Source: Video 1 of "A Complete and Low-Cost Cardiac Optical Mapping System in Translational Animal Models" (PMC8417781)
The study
The authors build an inexpensive camera, LED and perfusion set-up and test it on isolated pig and rabbit hearts, kept alive by pumping warm oxygenated solution through the aorta.

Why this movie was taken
To test voltage imaging in a whole pig heart in two conditions: left panel, paced by an electrode; right panel, ventricular fibrillation induced by a 9 V battery or rapid pacing. The heart carries the voltage-sensitive dye di-4-ANBDQBS (red excitation); blebbistatin minimises contraction. Baseline is removed and the signal inverted and normalised, then overlaid in reddish tones on the heart's anatomy: bright is depolarised tissue, dark is repolarised. Brightness is in arbitrary units. A clock in ms is printed above each panel, running from 0; the last frame reads 4990 ms and shows only one, centred heart, whose condition is not labelled. No scale bar is visible.

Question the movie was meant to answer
How does electrical activity spread over the heart surface in each condition, and how do the two compare?

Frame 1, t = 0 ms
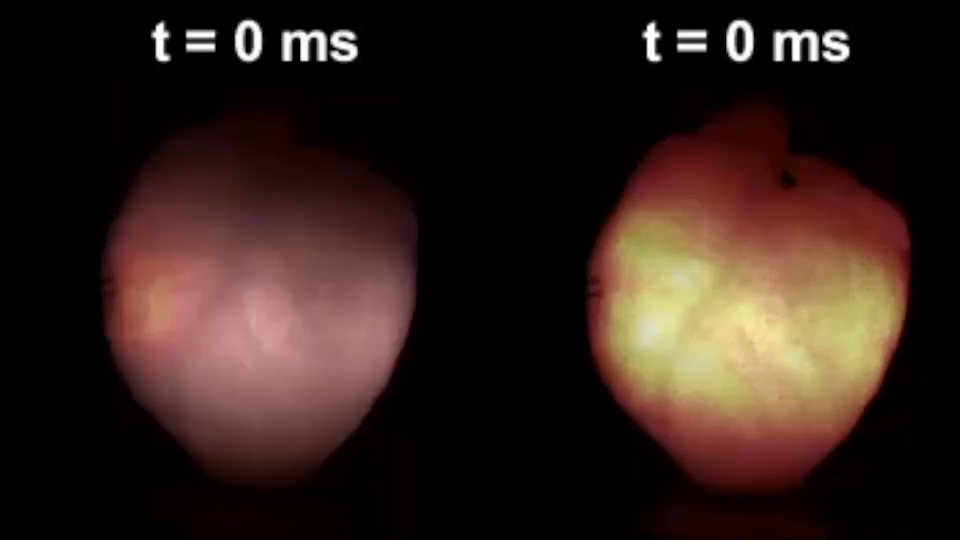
The pig ventricles are a sheet of myocytes electrically coupled through gap junctions. In each cell, sodium entry fires the action potential, calcium current sustains its plateau and potassium efflux ends it. Current passing into resting neighbours carries the wave onward, and the refractory period normally stops it from turning back. Di-4-ANBDQBS in the membranes reports voltage from the outer layers of the wall, while blebbistatin blocks myosin so that contraction does not distort the signal. The experiment asks how this same tissue conducts when one site sets the rhythm, and how it conducts in fibrillation, where other work shows waves breaking and re-entering tissue that has just recovered.

In the paced heart, a beat appears to be just starting: one small patch at the ventricular margin is depolarised while the rest of the visible surface is at rest and excitable. The patch lies beside dark marks that are probably the electrode, so this is likely the capture site. In the fibrillating heart, most of the mid-ventricular surface is already depolarised, unevenly and most strongly on the electrode side. The base and apex return too little light for their dimness to show that they are at rest. One frame cannot reveal wave direction or re-entry, and normalisation means brightness does not compare absolute voltage between the hearts.

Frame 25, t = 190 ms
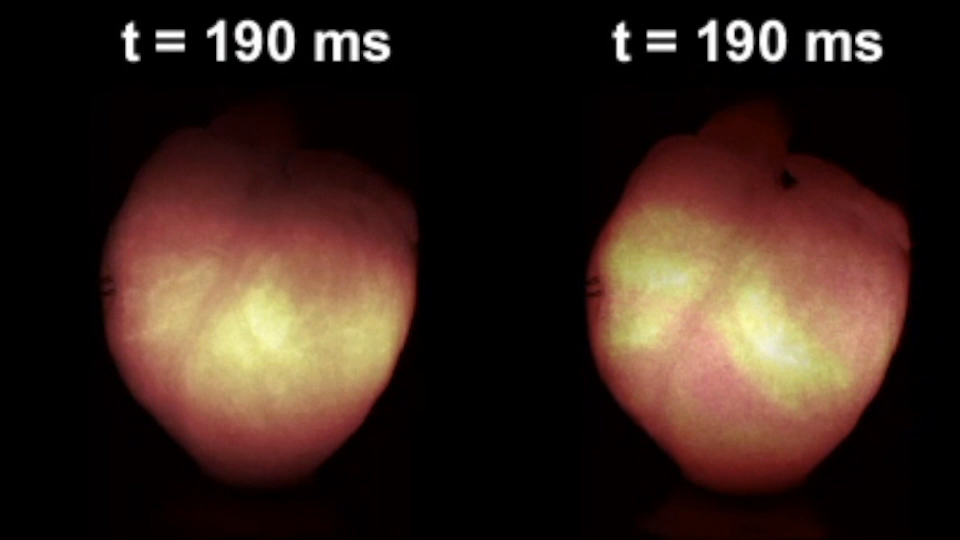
In the paced heart, one stimulus has produced one organised action potential, and the spread away from the marginal patch supports it as the capture site. By 30 ms the wave had crossed the mid-ventricle while the far margin was still at rest; by 62 ms that margin was depolarised too. Activation is fast because sodium current recruits each coupled neighbour. The tissue then holds a long plateau, probably calcium current balancing potassium efflux, and by 190 ms it is only slightly dimmer, as if repolarisation is beginning. The fixed bright centre probably reflects illumination or dye, not higher voltage.

The fibrillating heart never shares one plateau. The far margin depolarises, recovers and depolarises again within about 130 ms, and now a patch near the electrode-side margin and an oblique mid-ventricular band are separated by more repolarised muscle. A similar pattern appeared at 94 ms, hinting at recurring pathways. Such quick re-excitation implies short action potentials and probably re-entry, though no complete circuit is traceable.

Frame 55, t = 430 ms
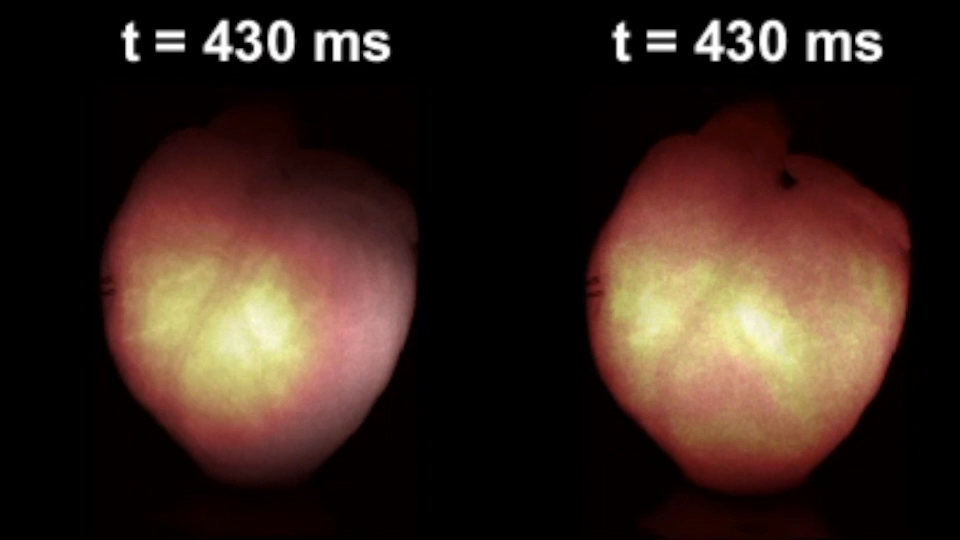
The paced heart has completed its first action potential, rested and been captured again. Muscle nearest the electrode repolarises first: by 270 ms it is near rest while the far margin is still depolarised, and by 318 ms only a faint trace remains there. Recovery thus follows the order of activation, as expected if potassium efflux ends action potentials of similar length across the surface. The tissue stays at rest through 382 ms, probably regaining sodium-channel availability. At 430 ms a new wave has passed mid-ventricle from the electrode side, matching the stage at 30 ms, so the cycle is about 400 ms.

The fibrillating ventricles never share such a rest, and now show a complete circuit. In the lower mid-ventricle, activity lies toward the electrode side at 238 ms, at the centre by 254 ms, in an oblique band toward the far side at 270 ms, and near the apex and far margin by 286 ms. It is back toward the electrode side by 318 ms. The sequence repeats through 350 and 430 ms, turning clockwise as viewed about once every 80 ms. A wave returning to its origin each time that muscle recovers is what surface re-entry would produce, although a scroll wave deeper in the wall could project the same pattern. Electrode-side muscle joins less regularly, so the circuit does not entrain the whole surface.

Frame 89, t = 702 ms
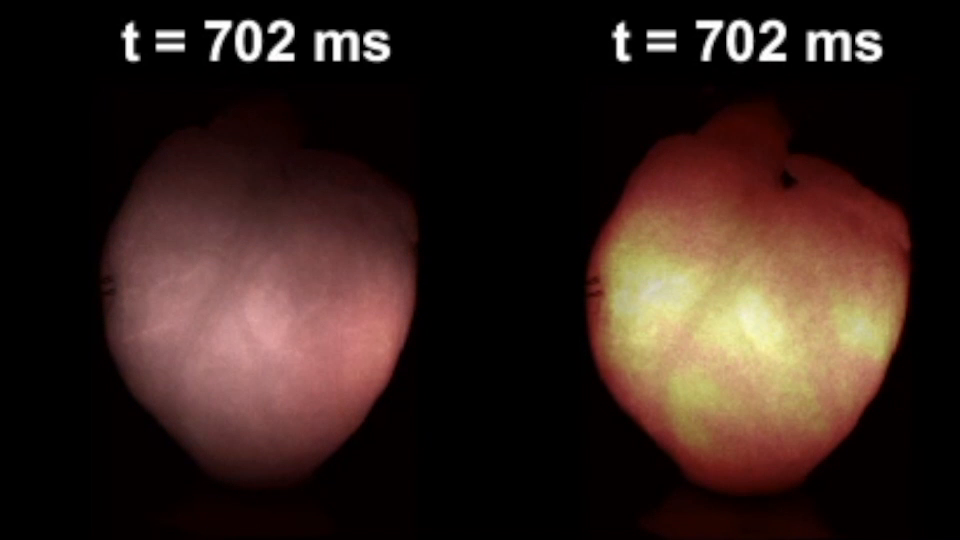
The paced heart repeats its first beat almost exactly, so each stimulus appears to recruit the same path through fully recovered muscle. The wave fills the far margin by 478 ms, and the whole sheet holds its plateau, dimming only slightly by 574 ms. Repolarisation then accelerates: muscle near the electrode is well recovered by 654 ms, and at 702 ms only the far margin retains a trace. Late potassium currents probably drive this final fall as calcium current wanes. An action potential of roughly 250 ms leaves a resting interval before the next expected stimulus.

Over the same period the fibrillating ventricles are re-excited several times. The clockwise circulation in the lower mid-ventricle is clear to about 460 ms and then weakens. Similar mid-ventricular patterns still recur at 510, 606 and 702 ms, but a band near the apex at 510 and 606 ms gives way to a patch nearer the electrode side, so pathways shift between cycles. The rate also differs by region: the centre re-fires about every 85 ms and dips fully between firings, whereas low electrode-side muscle fires only at 446, 542 and 654 ms, about every 105 ms. Impulses from the faster muscle probably fail to enter the slower region on some cycles.

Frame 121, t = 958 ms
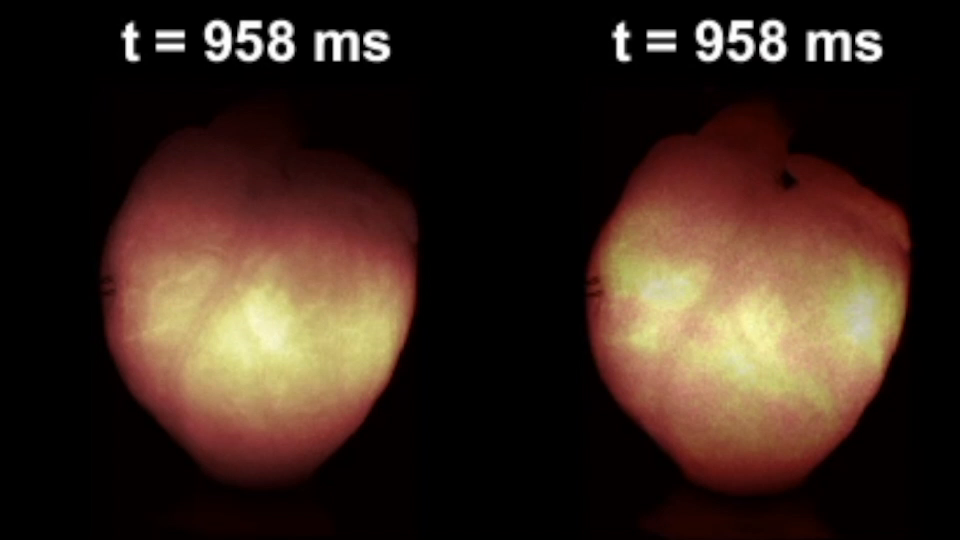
The paced heart has rested and been captured a third time. At 734 ms the visible sheet is repolarised, and by 798 ms a small patch beside the electrode is depolarising, as at 0 ms. This confirms the 400 ms cycle (about 150 beats per minute) and strengthens the case for that patch as the capture site. Thirty-two milliseconds later a front bowed toward the far margin has passed mid-ventricle, as expected when muscle spreading outward from one source recruits rested neighbours. All the mid-ventricle is depolarised by 862 ms and has dimmed only slightly by 958 ms, so the plateau currents are still nearly balanced.

In fibrillation, muscle toward the base on the electrode side depolarises at 734, 830 and 926 ms, suggesting local recurrence every 96 ms or so, although sparse sampling could hide faster cycles. The far margin does not keep step: active at 734 and 830 ms, it is weaker at 926 ms, then strong again at 958 ms. Neighbouring regions are probably linked by variable conduction or block rather than driven by one stable circuit.

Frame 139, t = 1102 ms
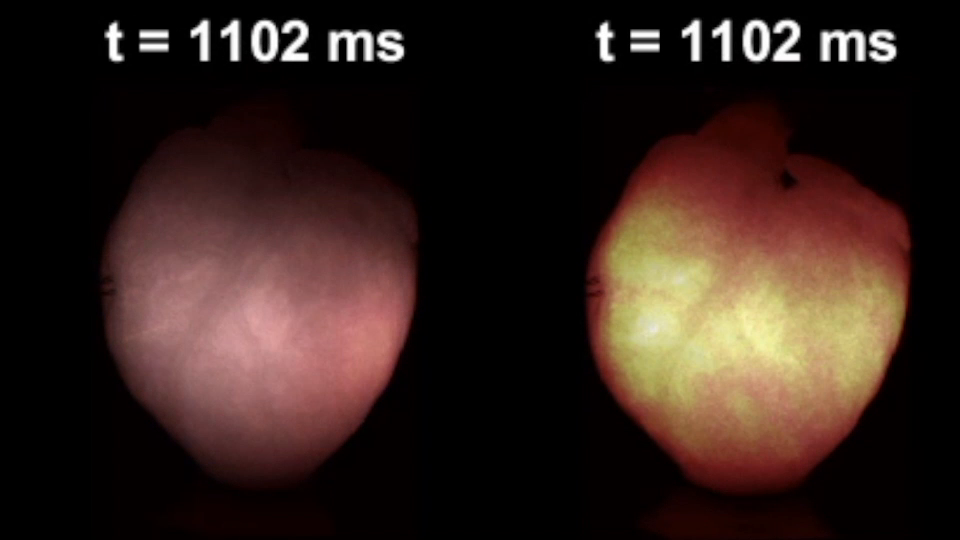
The paced heart ends its third action potential just as it ended the second: 1102 ms matches 702 ms, one 400 ms cycle earlier, with no visible beat-to-beat alternation in duration. The plateau fades only slowly to 1022 ms. Muscle near the electrode then recovers by 1054 ms and the mid-ventricle by 1086 ms, leaving a trace at the far margin. Recovery sweeps across in roughly the time activation took, which supports similar action potential durations across the surface, probably with potassium efflux outweighing the waning calcium current.

In fibrillation, much of the mid-ventricle is depolarised together at 990 ms, but this does not settle into a shared plateau. Electrode-side muscle is active at 1022 ms and the lower mid-ventricle less so; by 1054 ms the balance reverses, and by 1102 ms it has switched back. That 80 ms alternation fits the 80–100 ms estimate. Cells probably fire shortened action potentials with little rest, as in other fibrillating hearts. No sustained circuit stands out in this interval, unlike the rotation seen before 460 ms.

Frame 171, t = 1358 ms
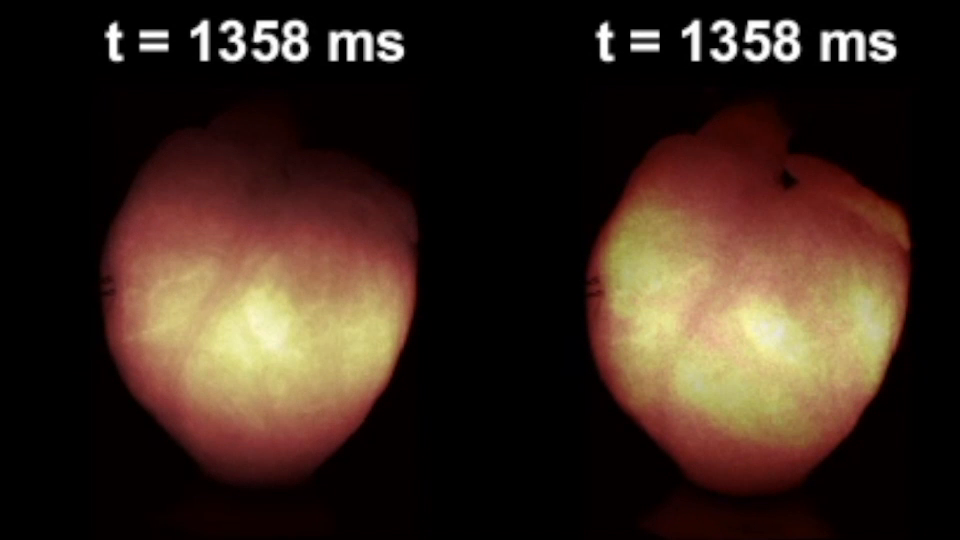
The paced heart completes its rest and is captured a fourth time, still on the 400 ms cycle. Its surface is uniformly repolarised at 1150 and 1182 ms. At 1230 ms the front has crossed mid-ventricle, as at 830 ms, and by 1278 ms the far margin is depolarised. The plateau then fades only slightly to 1358 ms. The wave reaches the far side long before its origin recovers, so its wavelength (conduction speed times refractory period) probably exceeds the visible surface, leaving no excitable path back.

Fibrillating muscle supports several depolarised regions at once, as expected if shorter refractory periods shrink that wavelength. On the electrode side a small circuit now turns anticlockwise as viewed: activity lies toward the base at 1246 ms, at the margin by 1278 ms, lower and beside the groove by 1310 ms, and toward the base again by 1326–1342 ms. The 1278 ms pattern therefore returns at 1358 ms, one 80 ms turn later, as surface re-entry would predict. Far-marginal and lower mid-ventricular activity recurs with it. From 1342 ms a strip at the far basal edge is also depolarised.

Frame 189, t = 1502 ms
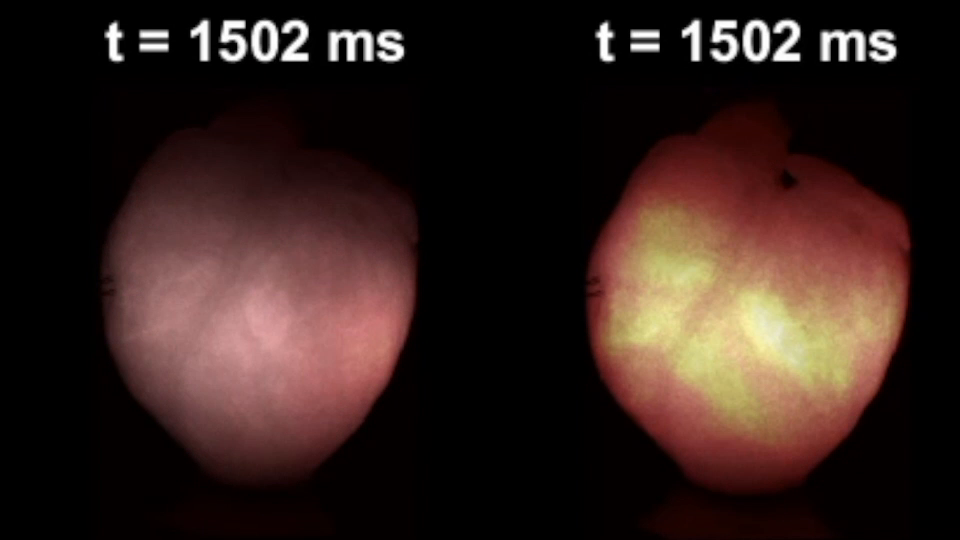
The paced heart ends its fourth action potential on schedule, with 1502 ms matching 702 and 1102 ms, so duration still shows no obvious alternation. The plateau wanes slowly to 1406 ms, then muscle beside the electrode loses voltage quickly: it is nearly at rest by 1470 ms while the far half remains depolarised, and at 1502 ms only the far margin keeps a trace. This acceleration fits inward-rectifier potassium channels, which are known to conduct more as the membrane repolarises, probably joining delayed-rectifier current.

In the fibrillating heart, the anticlockwise circuit on the electrode side keeps turning about every 80 ms, so the 1358 ms arrangement largely returns at 1438 ms, and 1374 ms resembles 1454 ms. With 1278 ms, this makes at least three successive turns. The far basal strip behaves differently: it stays depolarised from 1342 to about 1406 ms and is then silent while nearby ventricle keeps firing. It also discharged near 238 and 894 ms, so it probably follows a slower rhythm, perhaps as atrial appendage, or as basal muscle that the waves seldom enter.

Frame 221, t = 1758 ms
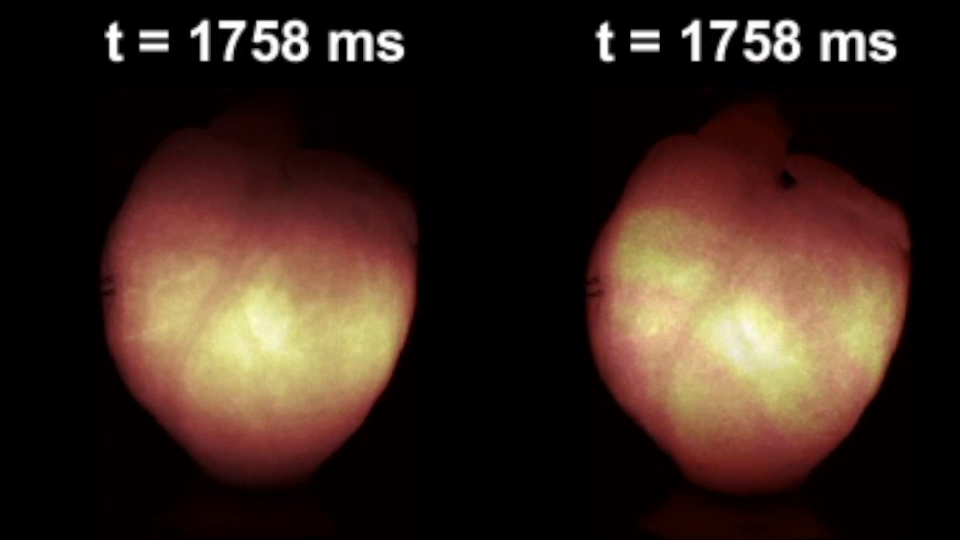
The paced heart rests and is captured a fifth time, and its four intervals still average about 400 ms. After uniform rest at 1534 ms, muscle beside the electrode begins to depolarise at 1598 ms. By 1630 ms the front has passed mid-ventricle, and by 1662 ms the far margin has joined. The front has a graded edge, perhaps because the dye signal sums cells at several depths that fire slightly out of step; in rabbit hearts 90% of this dye's signal comes from the outer 4.8 mm of the wall (PMC4400155). The sheet then holds its plateau, fading only slightly by 1758 ms.

The fibrillating heart largely repeats its 1502 ms pattern at 1662 ms and its 1598 ms pattern at 1758 ms, two 80 ms cycles later. Opposed circuits probably underlie this regularity. Toward the base on the electrode side, activity turns clockwise as viewed until about 1760 ms, while just below it the anticlockwise circuit stays clear to about 1620 ms; such a pair resembles figure-of-eight re-entry. Lower on the far side, another anticlockwise circulation has run since about 1500 ms. At 1630 and 1726 ms depolarisation is broader and more even, perhaps where waves at different depths overlap in the signal.

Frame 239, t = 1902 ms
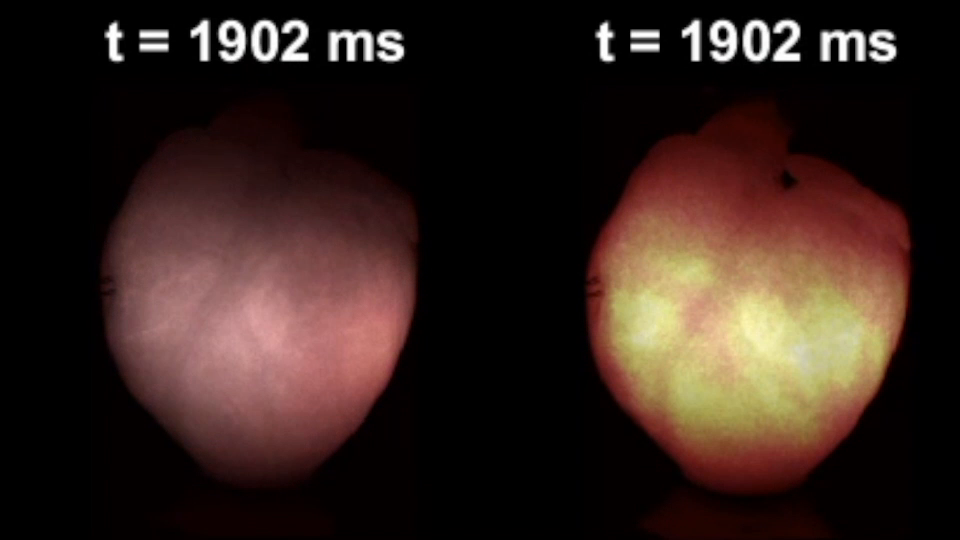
The paced heart completes a fifth action potential on the same schedule, with 1902 ms matching 1502 ms, so every stimulus seen so far has found recovered muscle and no duration alternation is evident. The plateau wanes slowly to 1822 ms. Potassium efflux then probably outpaces the remaining calcium current: electrode-side muscle has lost much of its depolarisation by 1854 ms, the mid-ventricle by 1886 ms, and only the far margin keeps a trace at 1902 ms.

In fibrillation, the centre now cycles out of step with the muscle around it. It is depolarised at 1758 and 1854 ms, but strongly repolarised at 1806 and 1886 ms while electrode-side, lower and far-side muscle is active, an 80 ms repeat. By 1902 ms it is depolarised again, joined to the far-side patch, so a wave may be entering from that side. The anticlockwise circulation on the lower far side, still turning about every 80 ms, could supply it, though breakthrough from deeper muscle remains possible.

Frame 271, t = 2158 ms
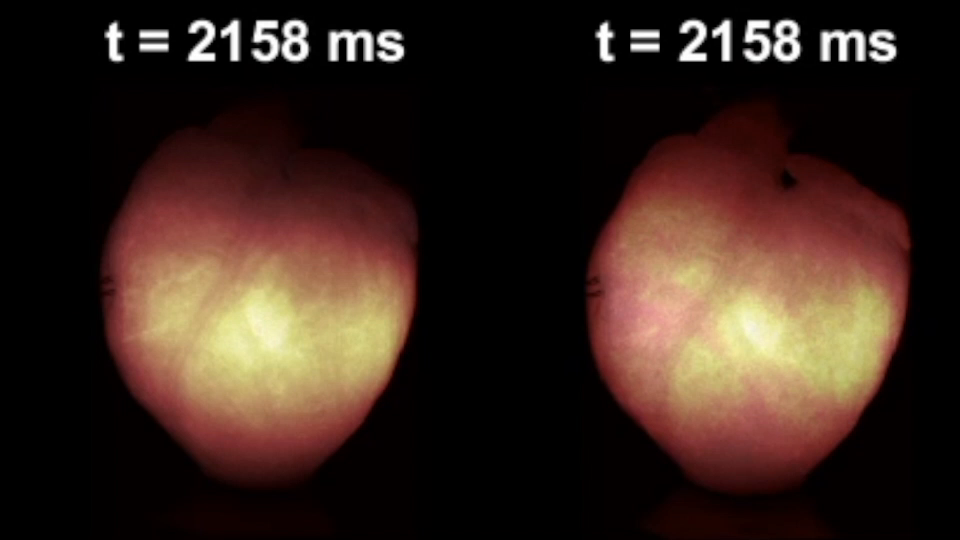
The paced heart is captured a sixth time from full rest, and its stage at 2030 ms matches 1630 ms, so the 400 ms cycle holds. The surface is repolarised at 1950 and 1982 ms. By 2030 ms a front bowed toward the far margin has crossed mid-ventricle, and by 2078 ms it has filled that margin. Muscle on both sides of the oblique groove, probably a coronary vessel with fat, is depolarised, with no sign of block there. The plateau fades only slightly by 2158 ms.

In fibrillation, one pattern holds for a cycle and then decays. The 1902 ms arrangement returns at 1982 ms, and 1950 ms at 2030 ms, both 80 ms apart. By 2110 ms the electrode side still fires on time but the centre is weaker; by 2158 ms muscle beside the electrode is largely repolarised, while the centre and far side remain active. Some regions have probably met refractory muscle or shifted phase. The centre and electrode side fire together at 1950 ms, so the out-of-step relation I described was temporary.

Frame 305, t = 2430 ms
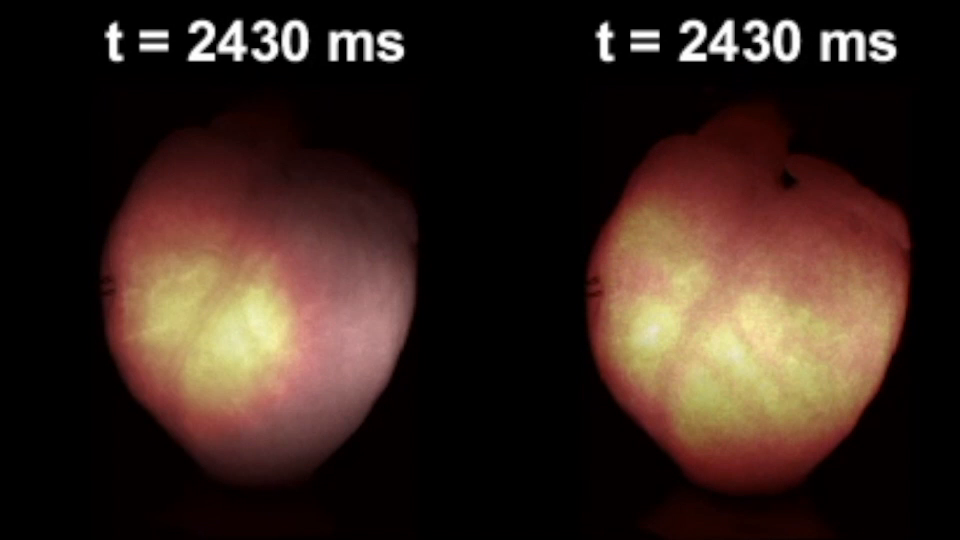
The paced heart recovers in the same order and is captured a seventh time, its stage at 2430 ms matching 2030 ms. The plateau fades first on the electrode side by 2238 ms, only the far margin keeps a trace at 2302 ms, and the surface rests through 2382 ms. The new front then crosses the oblique groove without visible distortion, so that groove is probably a poor signal source, such as fat over a vessel, rather than a conduction barrier.

In fibrillation, the muscle beside the electrode that had repolarised at 2158 ms is strongly depolarised by 2206 ms, so its silence was a brief recovery, not lasting block. The centre and far margin weaken meanwhile, then return at 2238 ms, 80 ms after 2158 ms. Electrode-side muscle is now active with them, so phase relations have shifted while the local cycle persists. By 2430 ms activity is broad, but the dim line between the electrode side and the centre follows the groove and may be partly anatomical. Unlike the rotations seen earlier, no complete circuit can be followed here.

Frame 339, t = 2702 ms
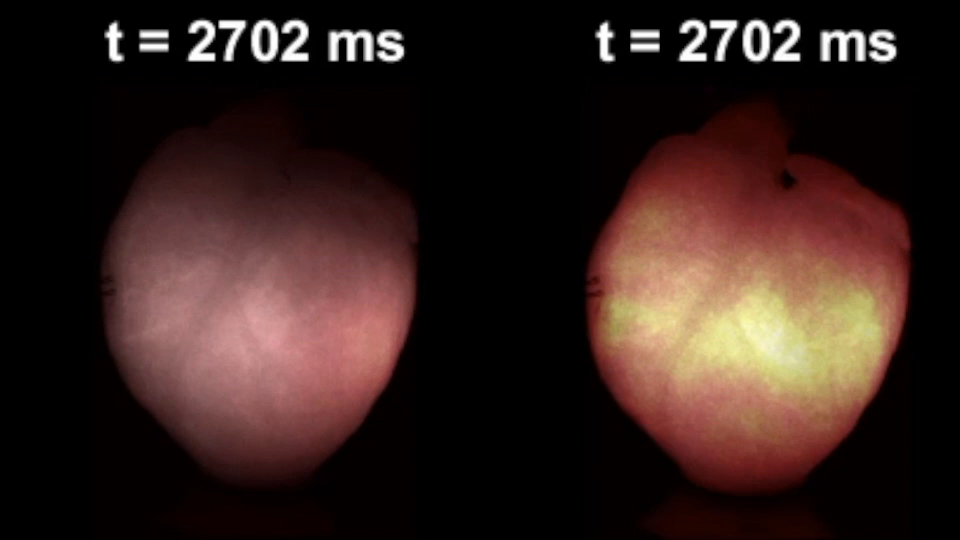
The paced heart completes its seventh action potential on the same 400 ms cycle, with 2702 ms matching 2302 ms. The wave fills the far margin by 2478 ms and the plateau wanes slowly. Electrode-side muscle then repolarises ahead of the rest by 2654 ms, leaving only a far-marginal trace at 2702 ms, so neither recovery order nor duration visibly changes.

The fibrillating heart now shows a repeated local direction of activity. On the electrode side, depolarisation sits low at 2430, 2526 and 2622 ms and is stronger toward the base at 2478, 2558 and 2654 ms. Over the same steps, far-side activity shifts from inside the margin to its edge. The low and inner positions return at 2702 ms, though the electrode-side patch is weaker. Waves probably travel baseward on one side and outward on the other, every 80–100 ms. At 2654 ms the centre has partly repolarised while lower muscle is active, so the pattern still varies. A re-entrant circuit or breakthrough from deeper muscle could feed both, but no return path is visible.

